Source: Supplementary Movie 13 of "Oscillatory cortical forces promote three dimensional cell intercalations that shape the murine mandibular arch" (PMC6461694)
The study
The authors image live, intact mouse embryos by light sheet microscopy, alongside mechanical measurements and mutants, to ask how the mandibular part of the first branchial arch, a core of mesenchyme covered by a one-cell-thick epithelium, gets its shape.

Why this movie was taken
It shows an intermediate-scale volume of tissue (about 100 cells is the scale given in the text) from the middle region of the arch of a 20 somite embryo carrying CAG::H2B-GFP, with no mutation or treatment stated. Green is H2B-GFP, marking nuclei; cell membranes are not shown in the frames seen. One panel: a 3D rendering in a box with scale ticks, apparently in µm, running to a little over 100 on the longer sides. The view starts roughly rostral (top-down), turns to a sagittal (lateral) view for most of the movie, then returns to rostral, so some apparent motion is the camera turning. Distal is to the right. Images were taken every 10 min; the printed clock runs from 00:00:00 to 03:00:00, read as 3 h.

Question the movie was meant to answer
How do the positions of nuclei within this volume change relative to one another over time, if at all?

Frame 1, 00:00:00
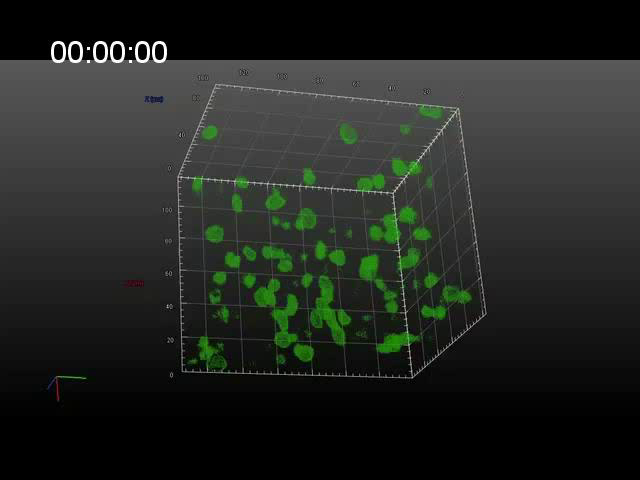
The tissue is the middle of a mouse first branchial arch at 20 somites, when the mandibular part is still an early bud. Its core is mesenchyme, known from other work to be mostly neural crest cells around a mesodermal centre, wrapped in a one-cell-thick epithelium. Such an arch could gain its shape through local proliferation, oriented division, or cells moving past one another and exchanging neighbours, as in convergent extension. H2B-GFP sits in chromatin, so each nucleus serves as a tracking point for its cell. Changes in spacing between nuclei could separate rearrangement from uniform growth or whole-tissue drift.

At time zero, the nuclei are mostly rounded to oval, roughly 10 µm across against the scale, and scattered through the depth of the volume with no obvious rows or common long axis. Some look crowded or joined in the lower middle, but nuclei at different depths overlap in this view, so this need not mean real contact. The gaps between them are probably filled by cytoplasm, matrix and nuclei too dim to render; the small ragged patches may be such dim nuclei or dying-cell fragments. I see no clear mitotic figure. This frame sets the starting arrangement and cannot yet show movement.

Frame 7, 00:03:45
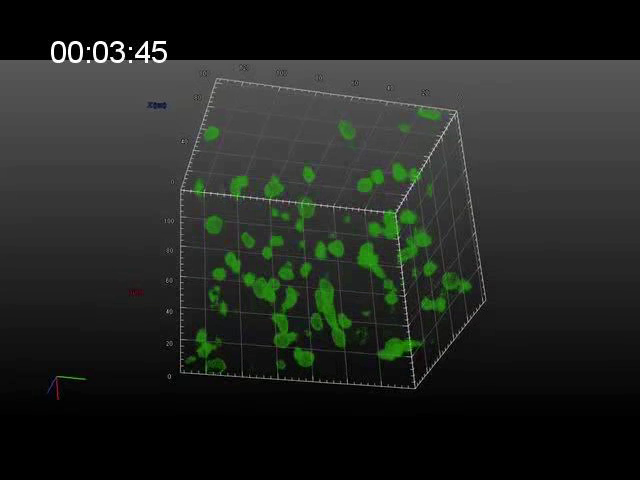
The mesenchyme shows no rearrangement here, and none could be expected: fewer than four minutes have passed on the clock and stacks were taken every 10 min, so this is probably still the first time point seen from a tilting camera. The H2B-GFP nuclei shift smoothly together with the box, each by an amount that fits its depth, and the same nuclei can be followed throughout without one dividing or disappearing.

The tilt does help with the tissue's architecture. Some nuclei that looked separate in the lower middle now line up into what seems a single long body, while others draw apart. This supports the earlier caution that crowding comes from overlap in depth, and the long body should not be read as a stretched nucleus or a file of migrating cells. The cells lie at many depths, as expected of loose mesenchyme, and whether they exchange neighbours remains untested.

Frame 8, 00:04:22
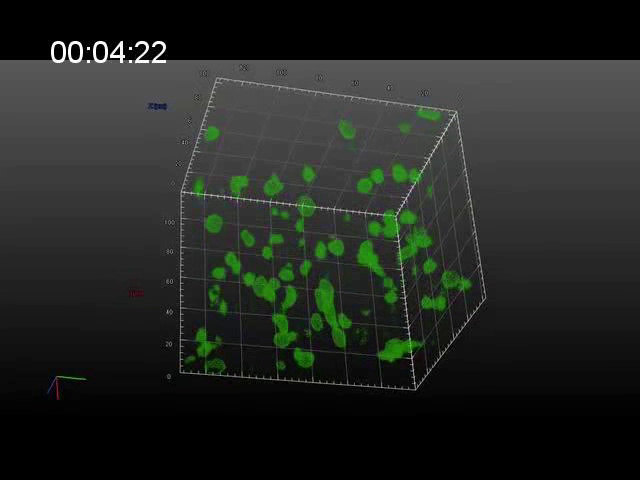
The mesenchyme did not visibly change: the same H2B-GFP nuclei keep their neighbours and shapes, and their slight common shift follows the tilting box. Only 37 seconds separate the two views, well inside the 10 min sampling interval, so this is probably still the first stack. Even a cell migrating at 10 to 20 µm per hour, a plausible speed for embryonic mesenchyme, would cover only about 0.1 to 0.2 µm in that time, far less than one nucleus. The stillness therefore says nothing for or against neighbour exchange.

The long body in the lower middle still seems to be made of several oval nuclei, the lowest with its own rounded outline, which fits overlap in depth better than one stretched nucleus. The ragged, speckled patches beside it also persist unchanged; whether they are dim nuclei or fragments of dying cells can only be judged from later stacks.

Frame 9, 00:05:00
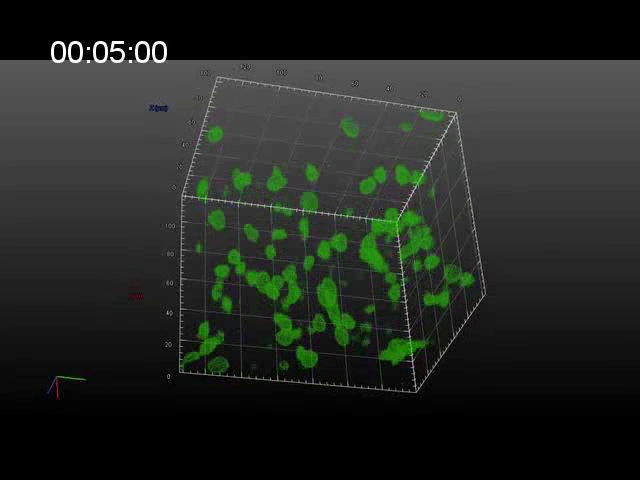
The mesenchyme now shows its first real time step. Several nuclei change outline abruptly in 37 seconds of clock time, which camera tilt alone would not do, so the display has switched to the next stack. The jump comes at clock 00:05:00 although stacks are stated to be 10 min apart, so the clock may not run in true time and any speed read from it is uncertain. Most nuclei keep their neighbours, including the long file in the lower middle. Two nuclei just proximal to that file now almost touch, and several near the upper distal corner run together. These could be small cell movements of a few micrometres, or changes in nuclear shape or brightness; one step cannot show neighbour exchange.

The ragged patches do change, contrary to the persistence noted earlier. One at the proximal side now looks like a compact oval nucleus, and the speckles distal to the file become fainter, smoother spots. This favours nuclei near the rendering threshold over dying-cell fragments, at least for the first. I see no clear division.

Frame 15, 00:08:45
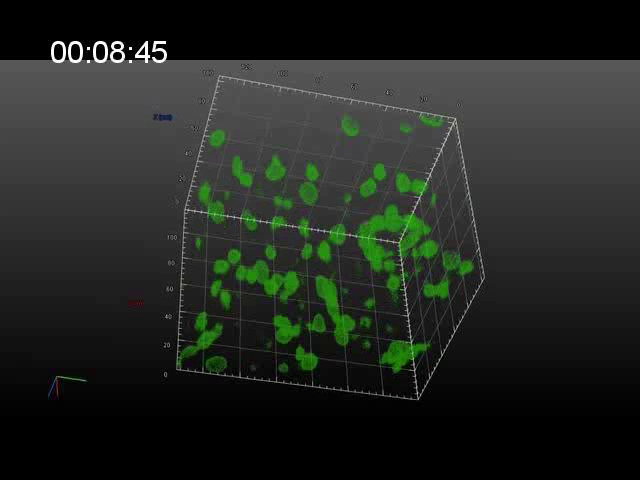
The mesenchyme shows no clear rearrangement over this interval. The H2B-GFP nuclei keep their shapes and glide together as the box tilts, with no second abrupt change in outline, as expected if the second stack is still on display. None divides or disappears.

The tilt again helps with depth. A nucleus near the upper proximal side that looked single resolves into two, and a pair above the long file separates while each keeps its rounded outline. In the upper distal cluster, the elongated mass and its neighbours swing into an arc around a darker gap. So much of the crowding I noted there at 00:05:00 is overlap in depth, and it is weak evidence that those cells moved together. The arc could be a chance alignment or cells bordering a real space such as a small vessel, but without a membrane or endothelial marker I cannot tell. Neighbour exchange remains untested until later stacks can be compared from a steadier view.

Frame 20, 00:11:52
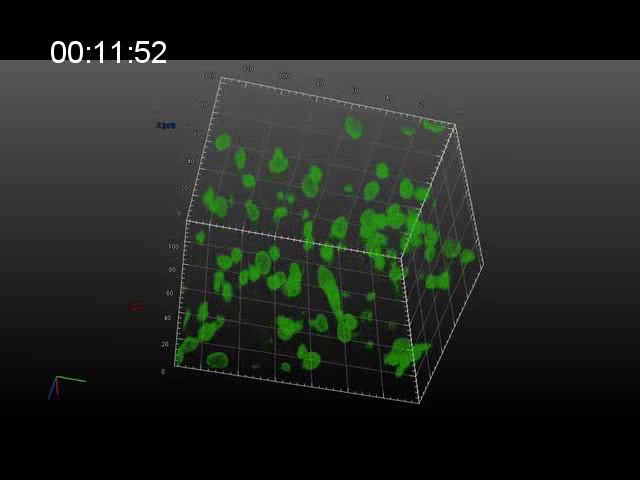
The mesenchymal cells are probably shifting locally against one another, by a few micrometres. Nuclear outlines and spacings change abruptly at clock 00:10:00 and then hold, with only the slow tilt after that. Two nuclei in the upper proximal part move slightly apart while a pair near the upper middle closes until they overlap. Opposite changes in one step are hard to explain by uniform growth, drift or the small tilt. Cells may be crawling or being pushed by neighbours, although nuclear turning or reshaping could contribute. Most nuclei keep their surroundings, so this is jostling without clear neighbour exchange, and I see no division.

The distal arc survives that step and then opens gradually into separate rounded nuclei as the view tilts, its gap narrowing. It was therefore largely nuclei lined up in depth, which weakens the vessel idea. The upper part of the long body becomes a smooth taper, so a truly elongated nucleus there is possible.

This second stack change follows the first by five clock minutes, so the clock still does not match the stated 10 min sampling and speeds remain uncertain.

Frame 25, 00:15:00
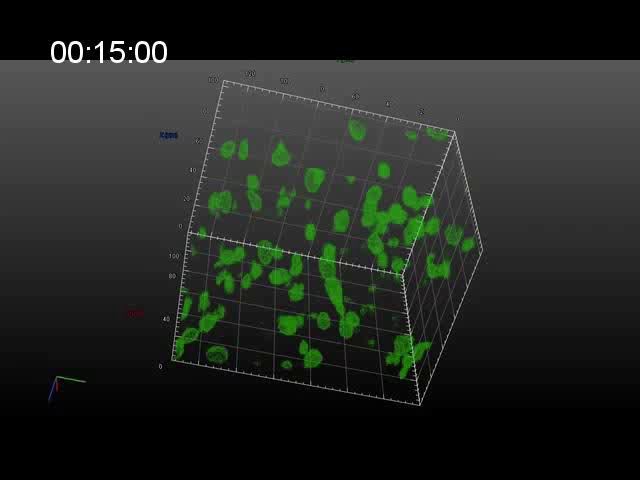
The mesenchymal cells keep jostling locally while the overall arrangement holds. At clock 00:15:00 nuclear outlines change abruptly again. Just proximal to the long body, two touching nuclei separate and leave a clear gap; both were already distinct beforehand, so this is not a division. In the same step two rounded nuclei further proximal run into one ragged mass. Such opposite local changes fit cells crawling or being pushed a few micrometres, though nuclear turning or rendering could contribute. Neighbour exchange is still not shown.

The long body lengthens only because tilt lines up another rounded nucleus with its upper end, again favouring several nuclei stacked in depth. The upper proximal pair I described as moving apart now lies level and close, mostly through tilt, so it is weak evidence for movement.

Stacks have now changed at 5, 10 and 15 clock minutes. If sampling was really every 10 min, true speeds are half those the clock implies.

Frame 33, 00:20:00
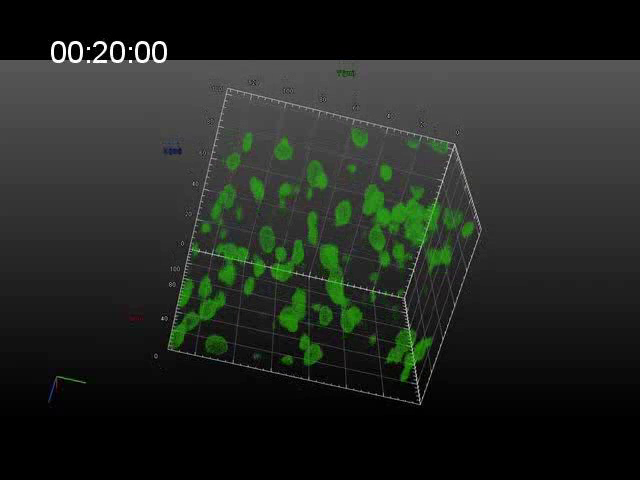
The mesenchymal cells keep jostling over small distances around a largely unchanged arrangement. Until 00:19:22 the nuclei glide smoothly with the tilt, then outlines and spacings jump at 00:20:00, as the next stack would produce. In that step, the pair just proximal to the long body closes its gap and touches. If this is the pair that parted at 00:15:00, the move was partly reversed, as expected of cells wandering or being pushed back and forth rather than steadily separating, though tilt had already narrowed the gap. The long body's thin lower tip becomes blunter, and a ragged two-lobed nucleus further proximal becomes a compact oval. These could be nuclear turning or reshaping, or changing brightness near the rendering threshold.

Other apparent changes build up gradually and so come from tilt: one nucleus seems to lengthen, and a second lobe appears on an upper nucleus, so I would not read that as division. The distal cluster crowds largely by overlap. Neighbour exchange is still not shown.

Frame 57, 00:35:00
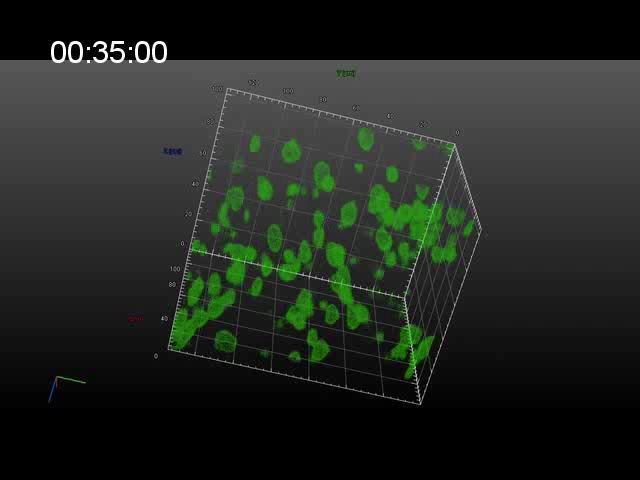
The mesenchyme moves mainly as a unit. The view is now steady, and over three stacks most nuclei shift distally together by about 4 µm while keeping their neighbours. This could be tissue carried along by growth nearby or the whole embryo drifting; a shared shift cannot tell these apart, but it is not cell rearrangement.

Local differences are smaller. Above the long body, an elongated profile develops a waist and becomes two unequal lobes. I saw no condensed chromosomes, so two overlapping nuclei sliding apart is likelier than division. The long body also notches between its upper rounded part and narrow lower part, again favouring separate nuclei. Near the proximal edge one nucleus fades step by step, probably dimming below the rendering threshold or leaving the volume; death is possible, but no fragments appear. The lower proximal nuclei merge into a nearly continuous file, which may be closer packing or overlap in depth. Neighbour exchange is still not visible.

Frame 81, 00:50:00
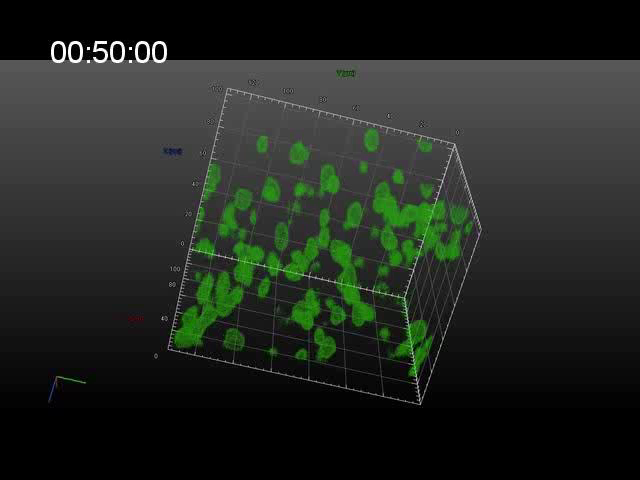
The mesenchyme keeps travelling distally as a largely intact group. The nuclei advance about 3 to 5 µm in three similar small steps, at clock 00:40:00, 00:45:00 and 00:50:00, and most keep their neighbours. A nucleus emerges at the proximal face while signal at the upper distal corner disappears, as expected if tissue is passing through a fixed box. Growth nearby or embryo drift could both do this.

Within that flow the nuclei also draw slightly closer together. Lower nuclei rise while upper ones run nearly along the sloping distal axis, and proximal nuclei gain a little on distal ones, so spacing shrinks by about 1.5 to 2% both across and along the arch. Narrowing across the arch would fit convergence, but convergence with lengthening should spread nuclei apart along the arch, and here they close up. Compaction, or the tissue turning out of the viewing plane, is as likely.

Other relative movements remain small. In the lower proximal group, an oval nucleus closes its gap with the file beside it, through jostling or overlap in depth. The two lobes above the long body hold their spacing over all three steps, which further weakens division, since anaphase would normally separate them within minutes. The faint proximal nucleus is now gone, without visible fragments. Clear neighbour exchange is still absent.

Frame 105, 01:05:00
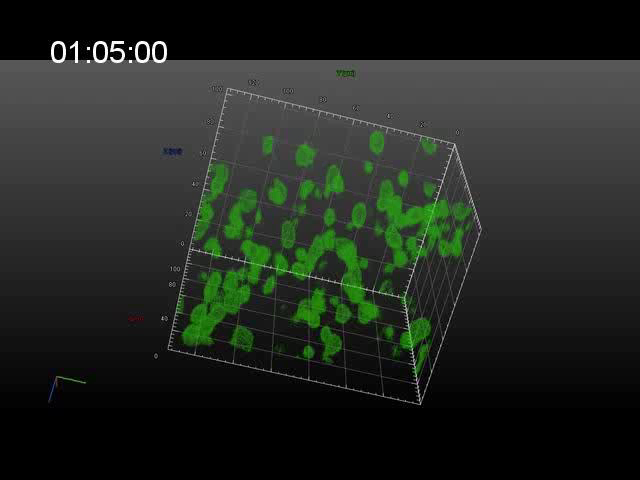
The mesenchyme keeps travelling distally as one group, most nuclei advancing about 3 to 4 µm in three small steps with their neighbours unchanged. Fresh signal at the proximal face fits tissue still passing through the box, carried by growth nearby or embryo drift.

One local relation does change. The two lobes above the long body, whose spacing I said was holding, now part: the upper remains a separate rounded nucleus while the lower slips toward the long body, leaving a clear gap by clock 01:00:00. Separation over several stacks, without condensed chromosomes, still suggests two cells sliding apart rather than anaphase. The lower nucleus and its proximal neighbours now form an arch with the long body's upper end. This could be a new contact, but overlap in depth could produce it too, so I would not count it as neighbour exchange.

The lower proximal nuclei also reshuffle slightly, several becoming more distinct, probably through jostling or changes in depth. I see no clear division.

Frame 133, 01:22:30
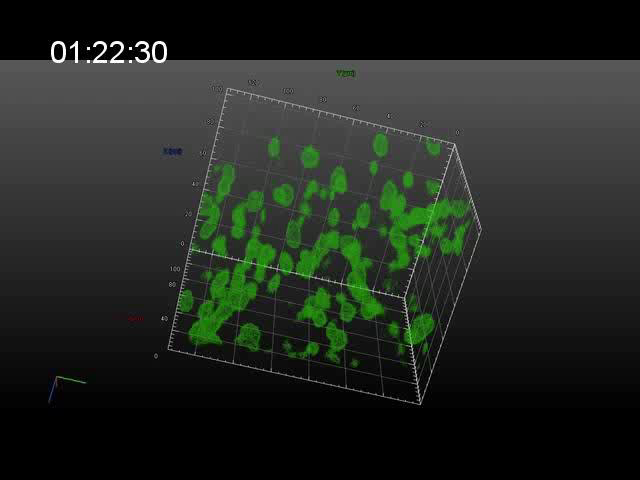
The mesenchyme is still carried distally as one group, with most nuclei advancing another 2 to 4 µm in three small steps. The upper nuclei keep their order and nearly their spacing, and a rounded nucleus enters at the lower proximal face. This remains tissue passing through the box, driven by growth nearby or embryo drift.

Local contacts loosen and tighten around that shared movement. The dense cluster beneath the arch opens into more distinct nuclei, while those on the arch's proximal limb run together. The lower proximal nuclei, which had become more distinct, merge again into a nearly continuous file, so that reshuffling was at least partly reversible; jostling or changing overlap in depth would do this. The arch itself persists around its gap, so the alignment is not a single-stack accident, though contact is still unproven.

Above the arch's proximal side, an oval nucleus broadens into a two-lobed profile. A second nucleus behind it or nuclear turning is likelier than division, as no separated chromosome plates appear. Clear neighbour exchange is still absent.

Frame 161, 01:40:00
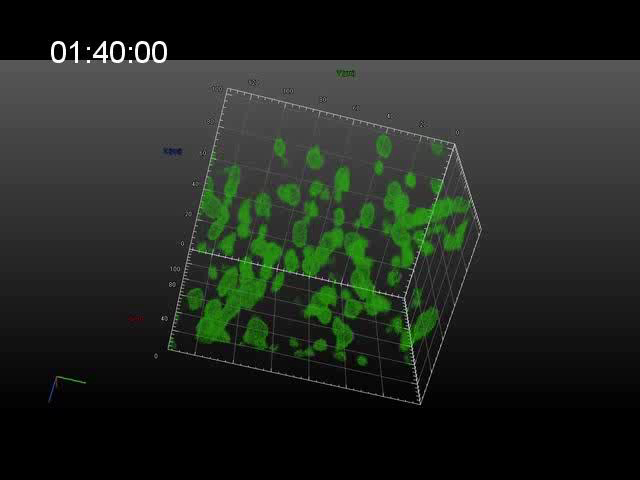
The mesenchyme is still carried distally as one group, by about 2 to 5 µm over four stacks, with most nuclei keeping their neighbours. Nuclei on the proximal side advance roughly twice as far as some upper distal ones. That could be slight compression along the arch, but cells at different depths also appear to move by different amounts. Specks of signal appear at the proximal face while a nucleus at the upper distal corner fades, as expected of tissue passing through the box.

The arch I described as persisting now parts at its crown, leaving two separate limbs, so a stable vessel border or lasting contact is less likely. Proximal to it, a long oval nucleus loses the narrow bridge to a smaller body above, which fits two cells shifting apart or changing overlap. The two-lobed nucleus noted earlier stays much the same, further weakening division. The lower proximal file thickens. This remains jostling, without clear neighbour exchange.

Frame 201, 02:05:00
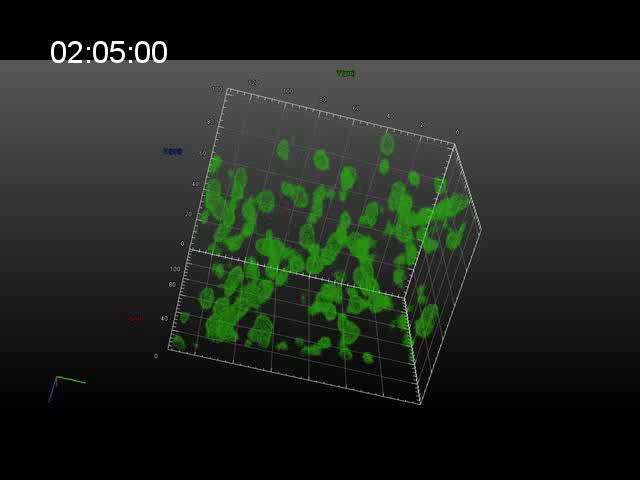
The mesenchyme is still carried distally as one group, but the flow is slowing. Most nuclei advance only about 2 to 4 µm over five stacks, less than half the pace of 00:20:00 to 00:35:00, while the upper ones keep their order. New nuclei enter at the upper and lower proximal face, and a faint one at the upper distal corner is lost, so tissue is still passing through the box. Steady growth nearby would not be expected to fade this quickly, so an embryo settling in its mount becomes somewhat more likely, though nothing fixed in view can prove it. One lower proximal nucleus advances about 6 µm and gains on the dense file ahead, again hinting at slight compression or a difference in depth.

Locally, profiles join. The small nucleus above the arch meets its proximal limb, and the oval nucleus beside it comes down onto that limb's foot. Further proximal, two nuclei link into a curved file. The arch's crown closes again, so the parting I noted at 01:40:00 was transient and weak evidence against contact. Cells jostling or overlapping in depth would explain all this. I see no division or clear neighbour exchange.

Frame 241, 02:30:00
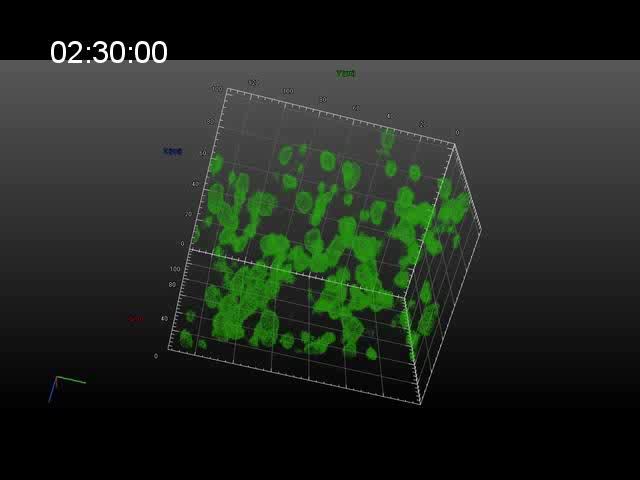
The mesenchyme shows its clearest lasting change in relative position so far, while most upper nuclei still advance about 1 to 4 µm distally as a group. The two-lobed profile above the arch's proximal side thins to a narrow bridge from clock 02:15:00, and a clean gap is open at 02:30:00. Its parts move in opposite directions across the arch until their centres lie roughly 15 µm apart, up from about 10 µm at 02:05:00. Shared drift cannot do this. The lobes were joined for about an hour and differ clearly in size, without chromosome plates, so two cells slipping past each other is likelier than anaphase, though daughters of an earlier, unseen division remain possible. The larger, distal member meanwhile closes its gap with the rod-shaped profile just distal to it. In this view it has lost one apparent neighbour and gained another, which is what intercalation would look like, but without depth or membranes the new contact may be overlap.

More proximally, an oval nucleus joins the top of a curved file, by contact or overlap in depth. The lower proximal file thickens suddenly only at 02:30:00, when ragged signal also appears around nuclei elsewhere; brighter rendering explains that better than cells packing together. The arch persists.

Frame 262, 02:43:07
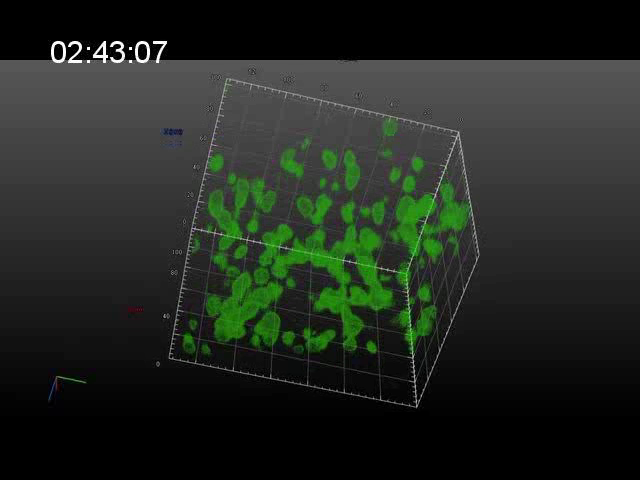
The mesenchyme's shared distal movement has almost stopped: at clock 02:35:00 most nuclei advance by less than 1 µm and keep their order. A flow that fades like this fits an embryo settling better than steady growth. In the same step, the ragged signal recedes a little and the lower proximal file thins, but only about half of the thickening seen at 02:30:00 is undone. Upper, well-separated nuclei had swollen at 02:30:00 and now shrink along with the file, so brighter rendering remains the likelier cause, though some real packing could remain.

From about 02:40:00 a new stack coincides with the view tilting back toward rostral, so changes in spacing are no longer reliable evidence of movement. The lower proximal file keeps resolving into separate rounded nuclei after that step, from tilt alone, so much of its apparent density was overlap in depth. The arch flattens into a band, and two upper nuclei run together as they come into line. This weakens the case that the arch's cells share a stable contact. I see no division or clear neighbour exchange.

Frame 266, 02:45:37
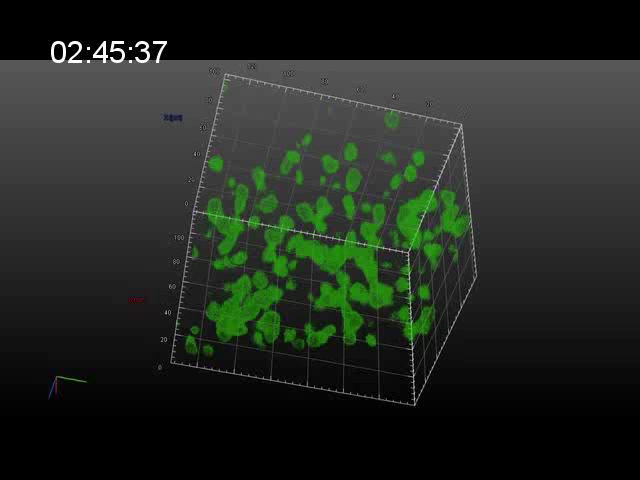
The mesenchyme still keeps its overall arrangement, with small local shifts at clock 02:45:00, when the next stack appears. Before that the nuclei only glide with the tilt. In that one step, two upper nuclei that had run together part cleanly, and a proximal oval nucleus broadens and pulls clear of its neighbour. Tilt had already been opening the first gap, so only the sudden part suggests cells jostling or nuclei turning.

A rounded nucleus above the lower proximal file, speckled in the previous stack, becomes smooth in the same step. Condensing chromatin at the start of mitosis could look speckled, but no metaphase plate or daughter pair follows, so a rendering difference is likelier. The clefts in the file partly close again, and the band joins the distal limb of the former arch; changing overlap could explain both. Neighbour exchange is still not shown.

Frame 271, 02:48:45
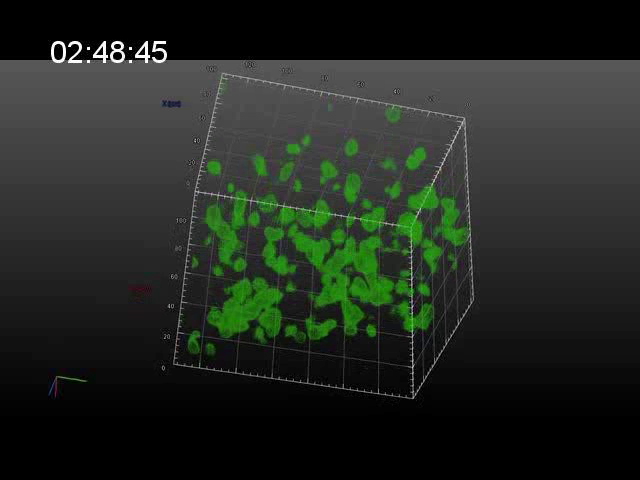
The mesenchyme shows no real movement over this interval. The H2B-GFP nuclei glide smoothly with the tilting box and no outline changes abruptly, as expected if the stack that appeared at clock 02:45:00 is still displayed. The stillness therefore says nothing about how mobile the cells are.

The changing angle does show how loosely the nuclei are arranged in depth. The dense band left from the former arch opens into separate lobes with clefts between them, while its lower side runs into the nuclei beneath. This indicates that its union with the distal limb, which I noted at 02:45:37, was largely overlap, and weakens it further as evidence of lasting contact. An upper proximal profile likewise resolves into two nuclei, while two distal nuclei line up and seem to fuse. Because these changes build gradually with the tilt, they should not be read as division, cells separating or neighbour exchange.

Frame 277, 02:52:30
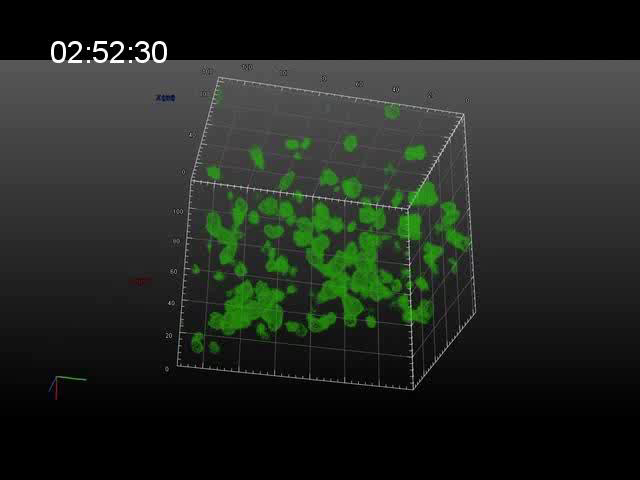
The mesenchymal cells again show small local shifts within a preserved arrangement, nearly all of them at clock 02:50:00, when the next stack appears. In that step, the small dark gap and the cleft in the dense distal cluster fill in, and the curved profile just proximal to that cluster shrinks to a ragged, broken one beneath a heart-shaped nucleus that stays intact. An elongated nucleus above the cluster becomes shorter and rounder. Filling in one place and loss in another do not fit a uniform brightness change, so cells jostling by a few micrometres or nuclei turning are plausible, although nuclei near the rendering threshold could add to it. The ragged pieces are weak evidence for cell death, since similar patches have come and gone before.

After the step, the nuclei only glide with the tilt, which also keeps changing their overlap. The upper nuclei hold their order, and I see no mitotic plate, division or clear neighbour exchange.

